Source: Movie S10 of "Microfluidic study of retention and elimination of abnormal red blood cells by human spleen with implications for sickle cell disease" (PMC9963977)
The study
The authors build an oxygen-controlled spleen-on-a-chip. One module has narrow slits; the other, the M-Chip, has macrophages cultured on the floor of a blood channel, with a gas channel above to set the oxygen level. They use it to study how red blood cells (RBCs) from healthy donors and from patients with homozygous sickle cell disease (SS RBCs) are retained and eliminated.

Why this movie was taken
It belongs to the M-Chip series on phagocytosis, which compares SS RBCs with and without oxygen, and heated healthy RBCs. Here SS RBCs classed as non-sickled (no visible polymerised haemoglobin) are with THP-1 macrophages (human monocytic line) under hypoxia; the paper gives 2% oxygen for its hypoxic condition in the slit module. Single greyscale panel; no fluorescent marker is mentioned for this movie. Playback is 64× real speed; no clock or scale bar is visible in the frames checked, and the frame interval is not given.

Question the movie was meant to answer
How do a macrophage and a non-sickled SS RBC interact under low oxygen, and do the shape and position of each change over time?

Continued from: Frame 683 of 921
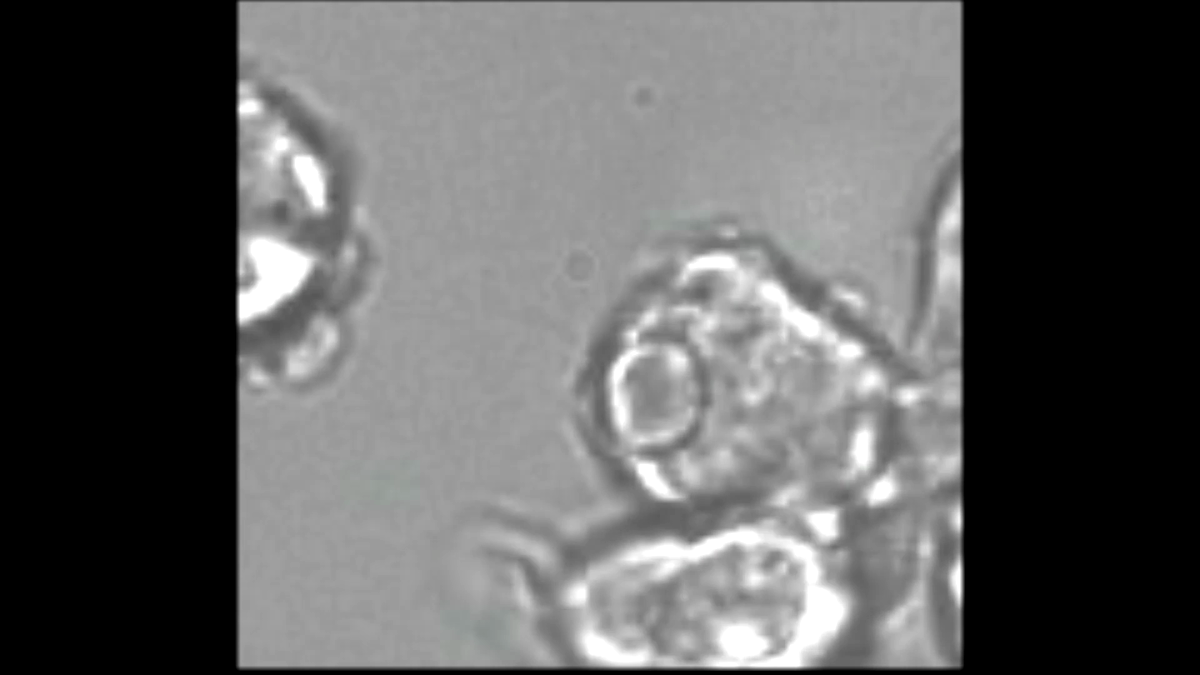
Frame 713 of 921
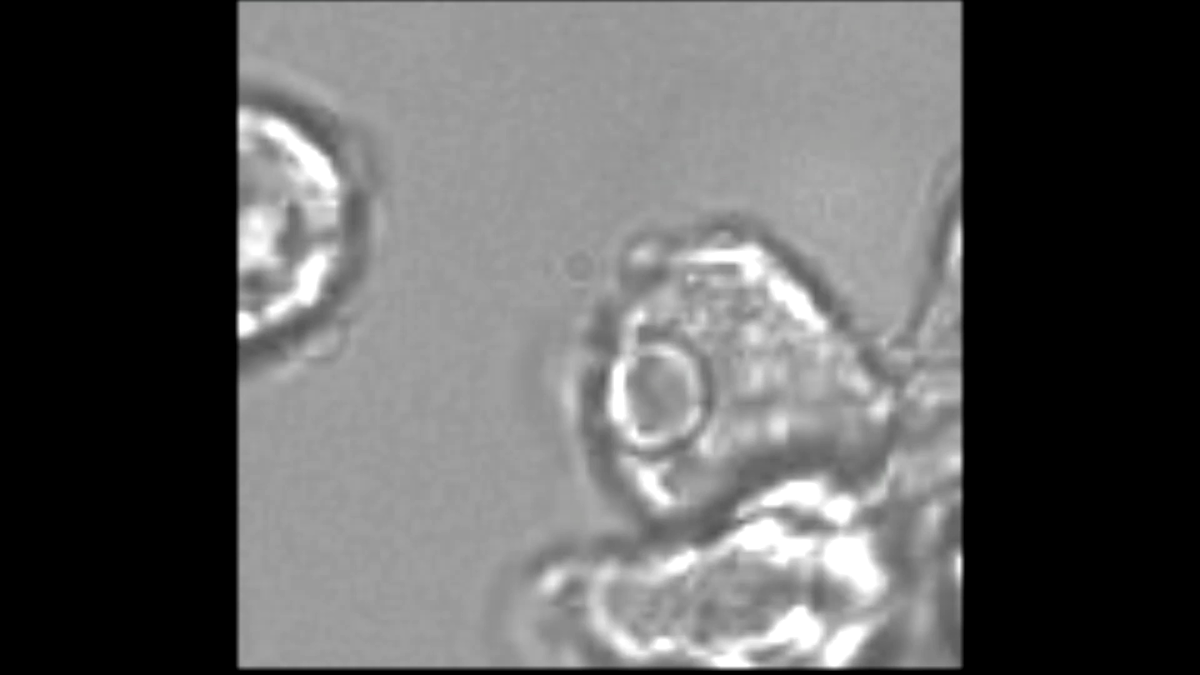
The fed macrophage holds its meal in place while its flank is reshaped against the macrophage below. Bright folds build up at their contact, and the fed cell's lower flank goes from nearly straight to concave. The lower cell may be pushing protrusions into it, or the fed cell may be drawing in its own cortex; the overlapping membranes do not show which cell owns the folds.

The red cell keeps its size, slight oval shape and place just behind the front, so this deformation is not visibly transmitted to it. Transport inward and digestion remain unshown. A small bulge persists on the fed cell's shoulder and a faint sheet later appears ahead of its front, suggesting modest renewed protrusion.

The lower macrophage spreads its thin sheet into a rounded fan, then folds it back into a short, bright-tipped lobe. The isolated macrophage swells a round bulge quickly and retracts it more slowly, leaving a smoother margin. This fits a bleb: pressure drives membrane outward, then a rebuilt actomyosin cortex pulls it back.

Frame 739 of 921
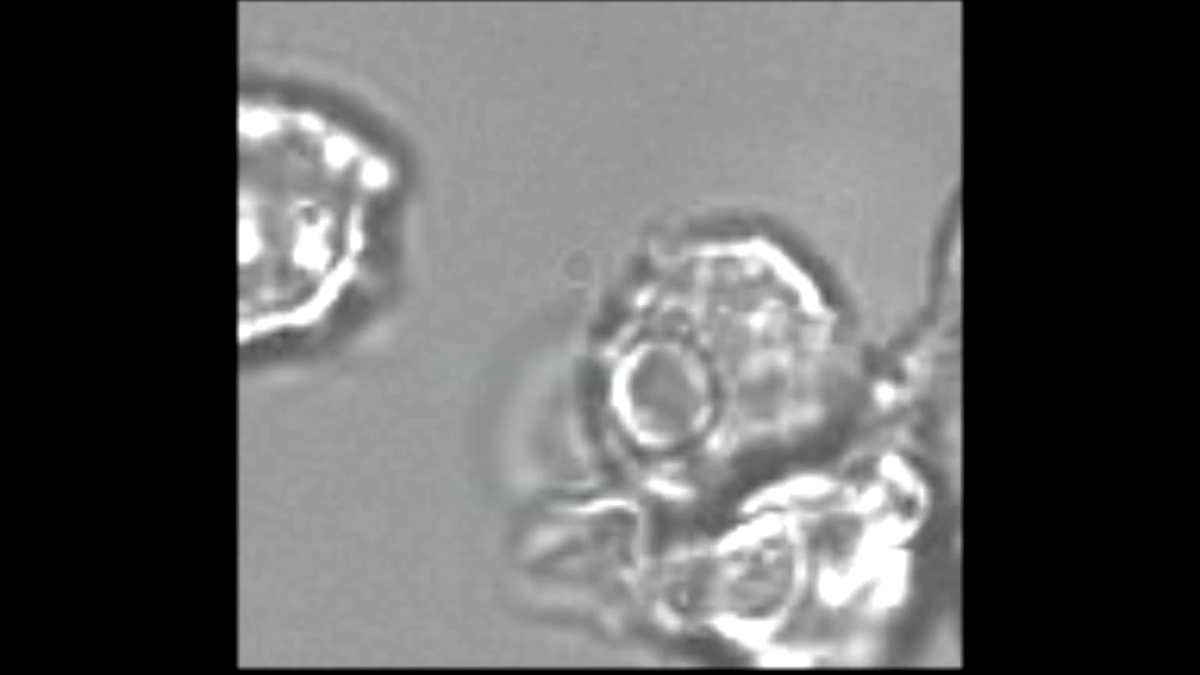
The fed macrophage rounds up by drawing in its rear. The tapered end that reached the cluster shortens, and a bright bead condenses at its tip. A gap opens late in the interval, and the bead is left between the cell and its neighbour, perhaps a remnant of their attachment. Adhesion release and cortical actomyosin contraction would explain this.

The red cell stays just behind the front, with a crisp margin and grey interior, but widens slightly and loses most of its oval shape. Relief of squeezing or a small tilt could do this; neither transport inward nor digestion is evident.

A thin sheet spreads ahead of the front. It first lines the fed macrophage's front, and its upper end stays rooted there, so it is probably renewed protrusion by this cell, although its lower end overlaps the lower macrophage's fan. The lower macrophage regrows this fan and throws it into ribbed ruffles, while a rounded, granular compartment becomes clearer inside it, possibly its nucleus or a phagosome. The isolated macrophage, smooth at first, pushes out an angular shoulder late on.

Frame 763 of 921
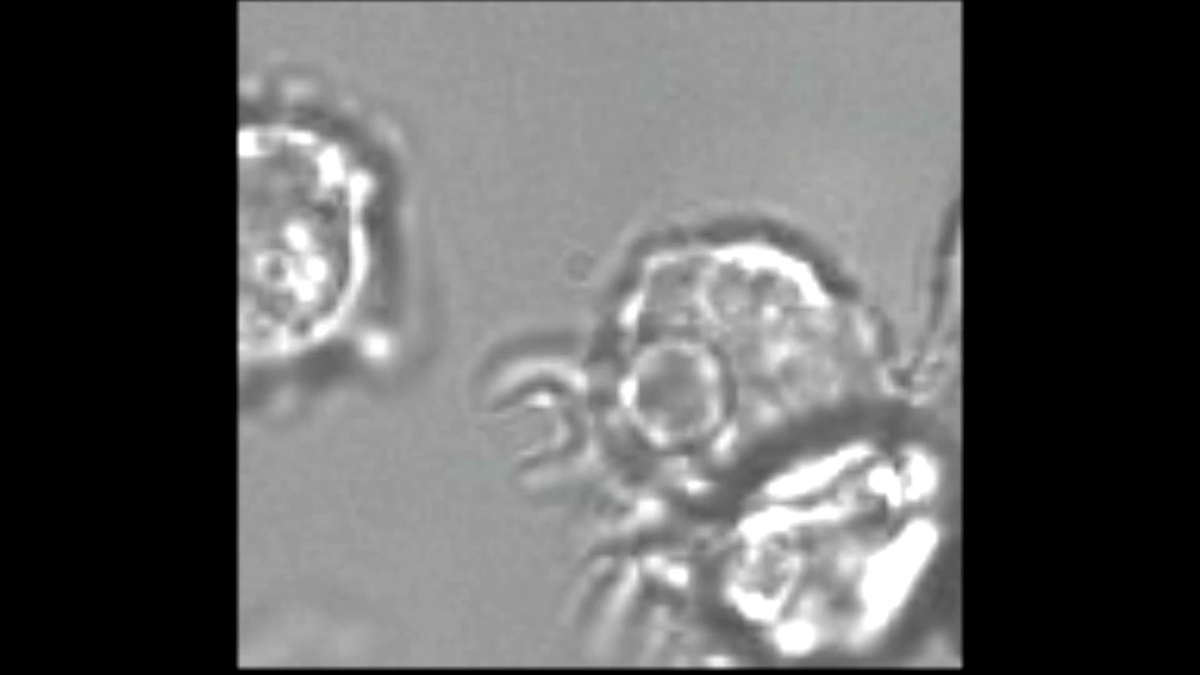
The fed macrophage resumes probing at its front. A thin sheet just ahead of the red cell lengthens into a narrow fold, reaches its furthest extent about midway, then shortens and curls into a hook. Actin-driven extension followed by retraction would explain this. As the lower macrophage's ruffles pull away, the fold stays rooted on the fed cell, so it belongs to this cell.

At its rear, the fed macrophage pushes out a pale, granule-poor lobe that narrows the gap to the cluster, reversing part of its rounding. The bead left there disappears as a beaded strand from the lower macrophage rises beside it and then retracts; whether the strand takes the bead or merely passes it is unclear.

The red cell stays round, grey and behind the front, shifting only about a tenth of its diameter inward; its margin blurs and sharpens with focus. Neither sustained transport nor digestion is evident. The isolated macrophage flattens its facing edge, with small lobes and a faint sheet at its borders.

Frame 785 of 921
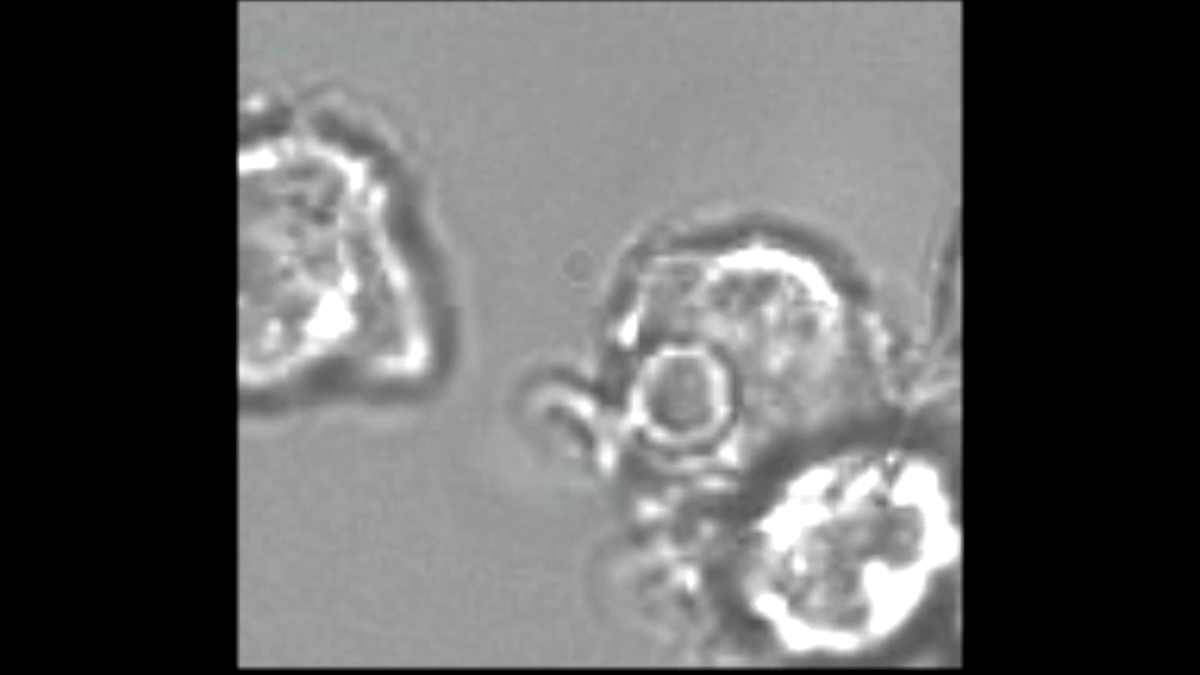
The fed macrophage pulls its probing fold back while holding its meal near the front. The hooked fold shortens steadily to a stubby curl, probably as its actin disassembles and membrane is drawn in. The red cell remains round, grey and intact in outline, moving inward with the nearby front by no more than about a tenth of its diameter. Its rim sharpens mainly through focus, so neither transport within the cell nor digestion is shown.

The lower macrophage rounds up: its ribbed ruffles crumple into a small tuft, and the cleft between its bright ridges narrows and breaks up, consistent with contraction and smoothing of surface folds. The rounded compartment inside loses its boundary, which weakens my earlier nucleus or phagosome reading, though focus may contribute.

The isolated macrophage turns a small corner spike into a broad, granule-poor wedge facing the gap. Gradual growth and an angular tip favour actin-driven spreading over a bleb.

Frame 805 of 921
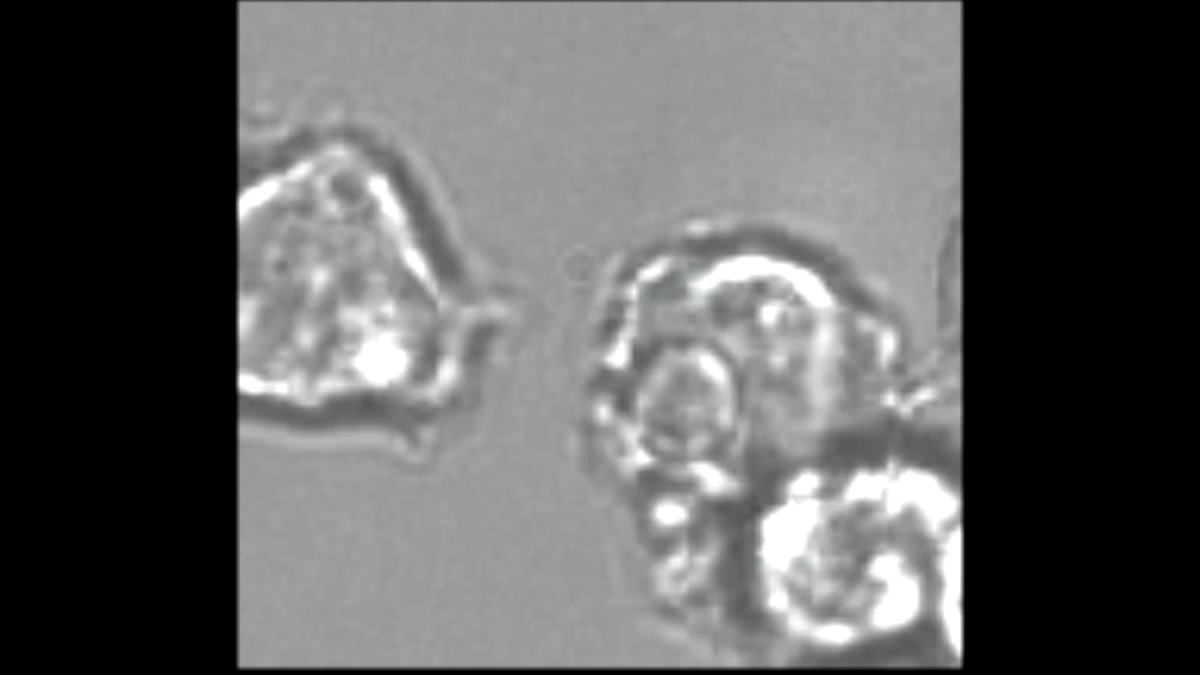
The isolated macrophage shifts its contents toward the gap and starts a new protrusion there. Granular cytoplasm and a bright vesicle cluster fill in behind the clear wedge, while a faint nub appears partway up its facing edge and grows gradually into a thin, folded sheet. Actin-driven spreading, with cytoplasm following, would explain this sequence and supports the earlier reading of the wedge as a protrusion rather than a bleb.

The fed macrophage finishes retracting its probing fold, which collapses into a ruffled tuft against its front. The red cell stays beside this front, without clear transport inward. Its crisp rim becomes thinner and uneven late on, its interior mottled, and its outline slightly longer along the front. Pressure on the phagosome or early remodelling of its contents could do this, but overlying folds and changing focus may account for it, so digestion remains unproven.

The lower macrophage gathers its remaining ruffles into compact tufts, consistent with further retraction.

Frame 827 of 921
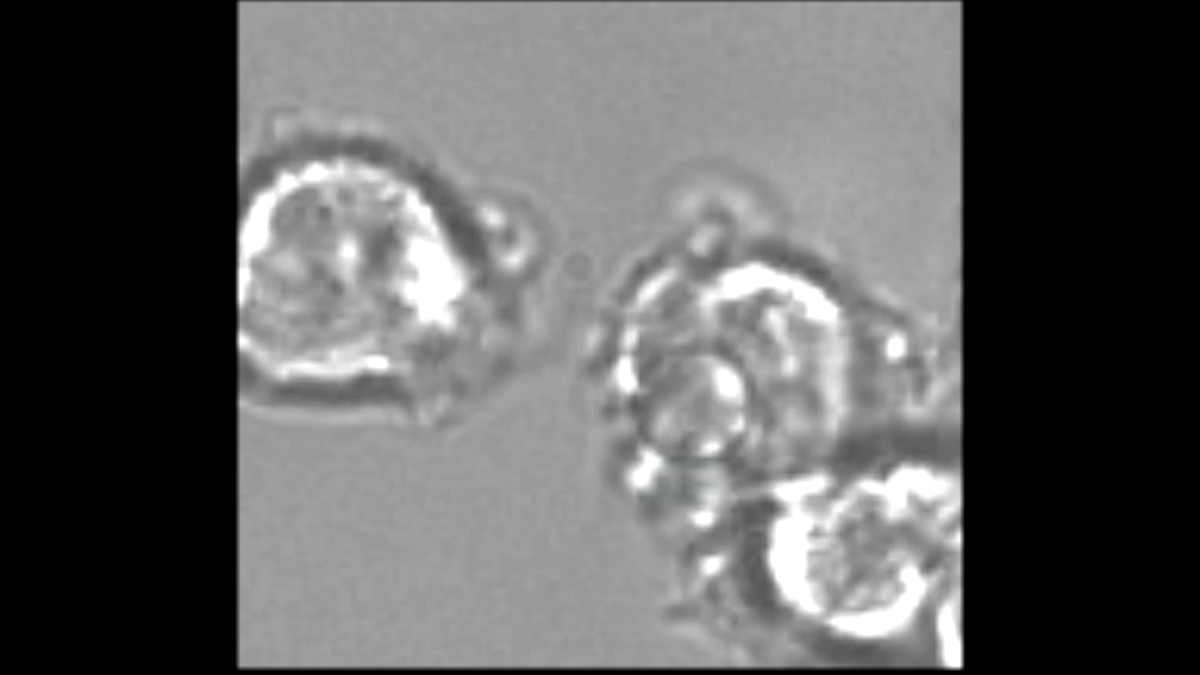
The isolated macrophage contracts its body while pushing a clear front toward the gap. Its pointed upper outline smooths into a dome, and its bright vesicle cluster climbs along the facing side, so rounding probably drives internal flow. The thin sheet reaches outward, then curls up and folds into a looped ruffle on the shoulder. Below it, a pale, granule-poor border broadens, consistent with actin-rich spreading that excludes organelles.

The fed macrophage starts a new protrusion on its upper side: a small bump gradually becomes a bright-tipped knob with a faint, rounded sheet beyond it. Gradual growth and the sheet favour actin-driven ruffling over a bleb. The red cell remains near the front, loses its slight elongation and becomes round, with a bright crescent along its inner side. This reversal weakens the possibility of lasting remodelling raised earlier; relieved pressure, tilt or focus could explain it. Transport inward and digestion remain unshown.

The lower macrophage's tufts shrink into scattered folds and a small spike.

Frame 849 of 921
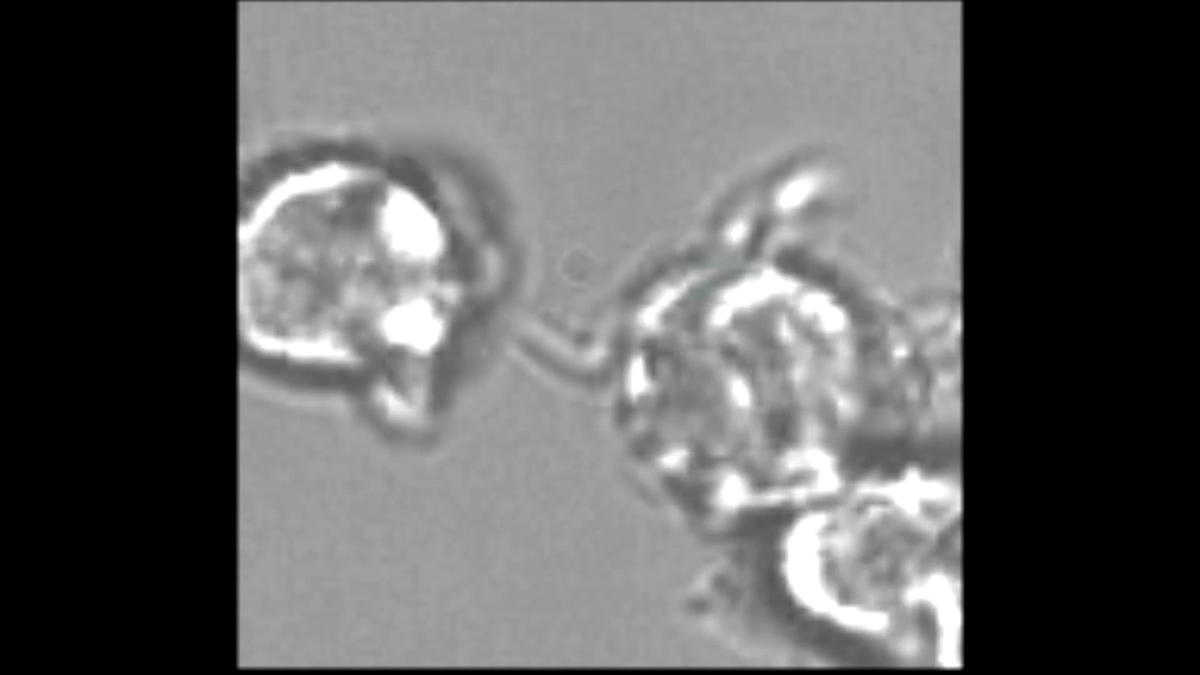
The fed macrophage extends a thin strand toward the isolated macrophage, which meanwhile pulls back its own clear front. The strand starts as a faint patch against the fed cell's margin, moves outward across the gap and then sharpens. It is therefore probably a thin sheet or fold of the fed cell, not a tether left by the retreating front. Its outer end comes close to the isolated cell, but contact is not clear, and its curve argues against strong tension.

As the isolated macrophage's front shrinks, a bright knob appears quickly at its lower corner, develops folds and ends as a tapered wedge, while the looped ruffle flattens into an arched sheet. Actomyosin contraction probably gathers the spread membrane, though pressure may have started the knob as a bleb. Its vesicle cluster splits in two, so the contents rearrange too.

The fed macrophage also extends its upper knob into a slender, bright-tipped fold, supporting actin-driven ruffling. The red cell stays near the front, but its crisp rim gradually breaks up, leaving an inner bright crescent. Phagosome remodelling is possible, but focus or overlying folds could explain this; lysis and digestion remain unshown.

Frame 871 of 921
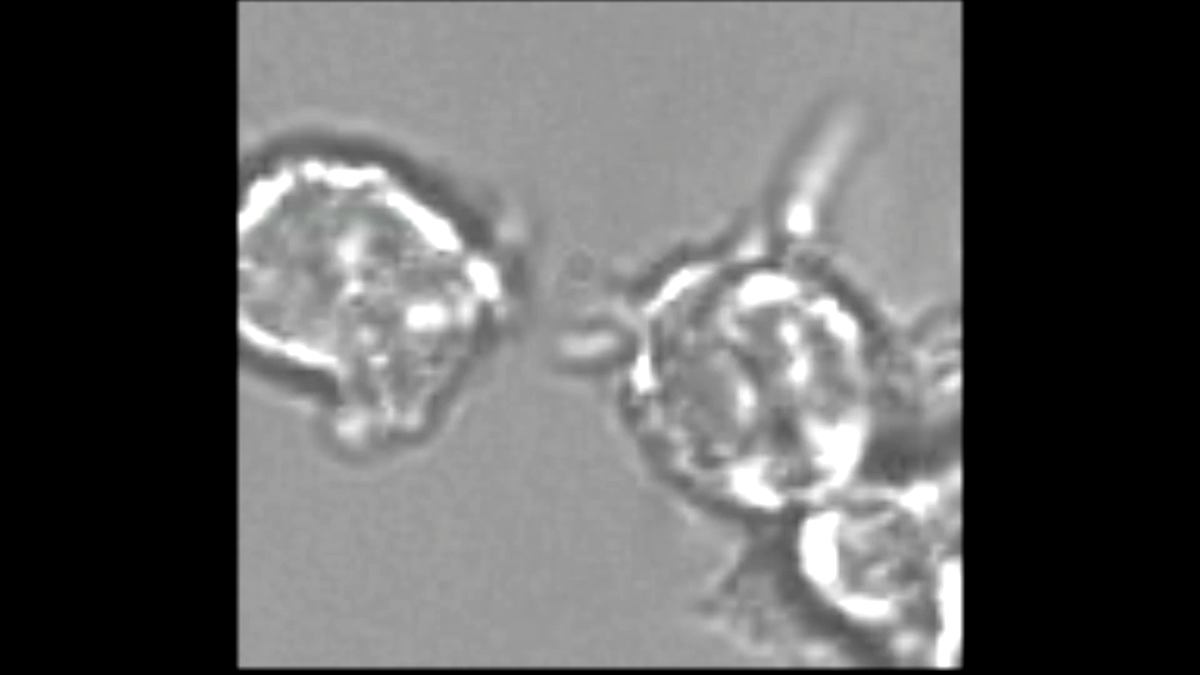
The isolated macrophage makes a brief push at the fed macrophage, then withdraws and redirects its contents. A bright tongue forms quickly between its two vesicle clusters and becomes a pointed front that reaches the connecting strand, while the lower wedge shrinks to a spike. The front then pulls back, and in the last step granular cytoplasm fills a broad lobe at the lower corner. That fast filling suggests pressure-driven flow, though actin may have opened the way.

As the two cells part, the strand shortens to a straight stub rooted on the fed macrophage with a free end, so it probably belongs to that cell, and any contact was too weak to hold. The fed cell's upper fold lengthens into a slender projection, while its lower flank rounds out.

The red cell stays near the front. Its crisp rim returns and then fades again, so the rim break-up noted earlier was probably focus or overlying folds, not phagosome remodelling. Digestion remains unshown.

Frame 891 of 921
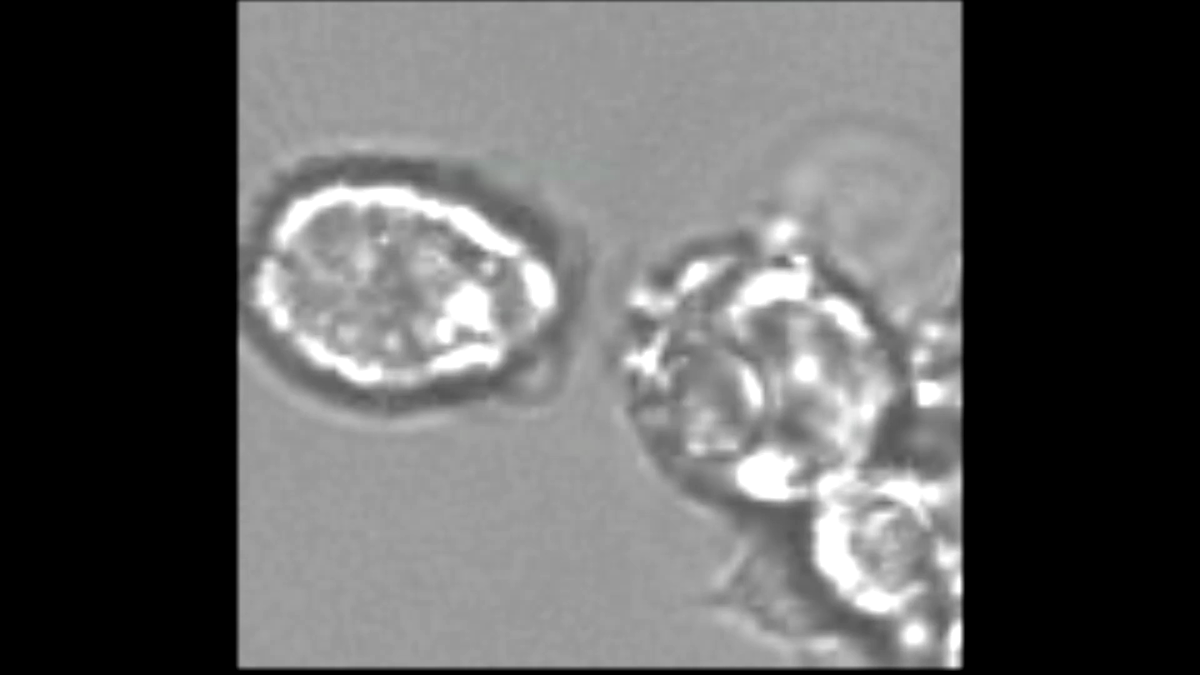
The isolated macrophage lifts its rear and moves bodily toward the fed macrophage, abandoning its lower lobe. Its vesicle clusters first merge on the facing side as the lobe drains back into the body. A bright knob then appears quickly ahead of them and becomes part of a clear, granule-poor cap. The cell ends as a smooth oval, its front advanced by nearly half a red-cell diameter and its rear drawn in, while the fed cell barely shifts. Cortical contraction probably squeezed cytoplasm forward into a bleb-like front, though actin may have helped.

The fed macrophage withdraws its probes. Its side stub shrinks into surface ruffles, supporting its assignment to this cell, and its upper projection swings upright, tilts over and collapses to a bright knob. The faint ringed disc beyond may be a thin sheet or an out-of-focus cell.

The red cell stays near the front, its rim sharpening and then fading, with late bright mottling low in its interior. Overlying folds or focus could explain this, so digestion remains unshown.

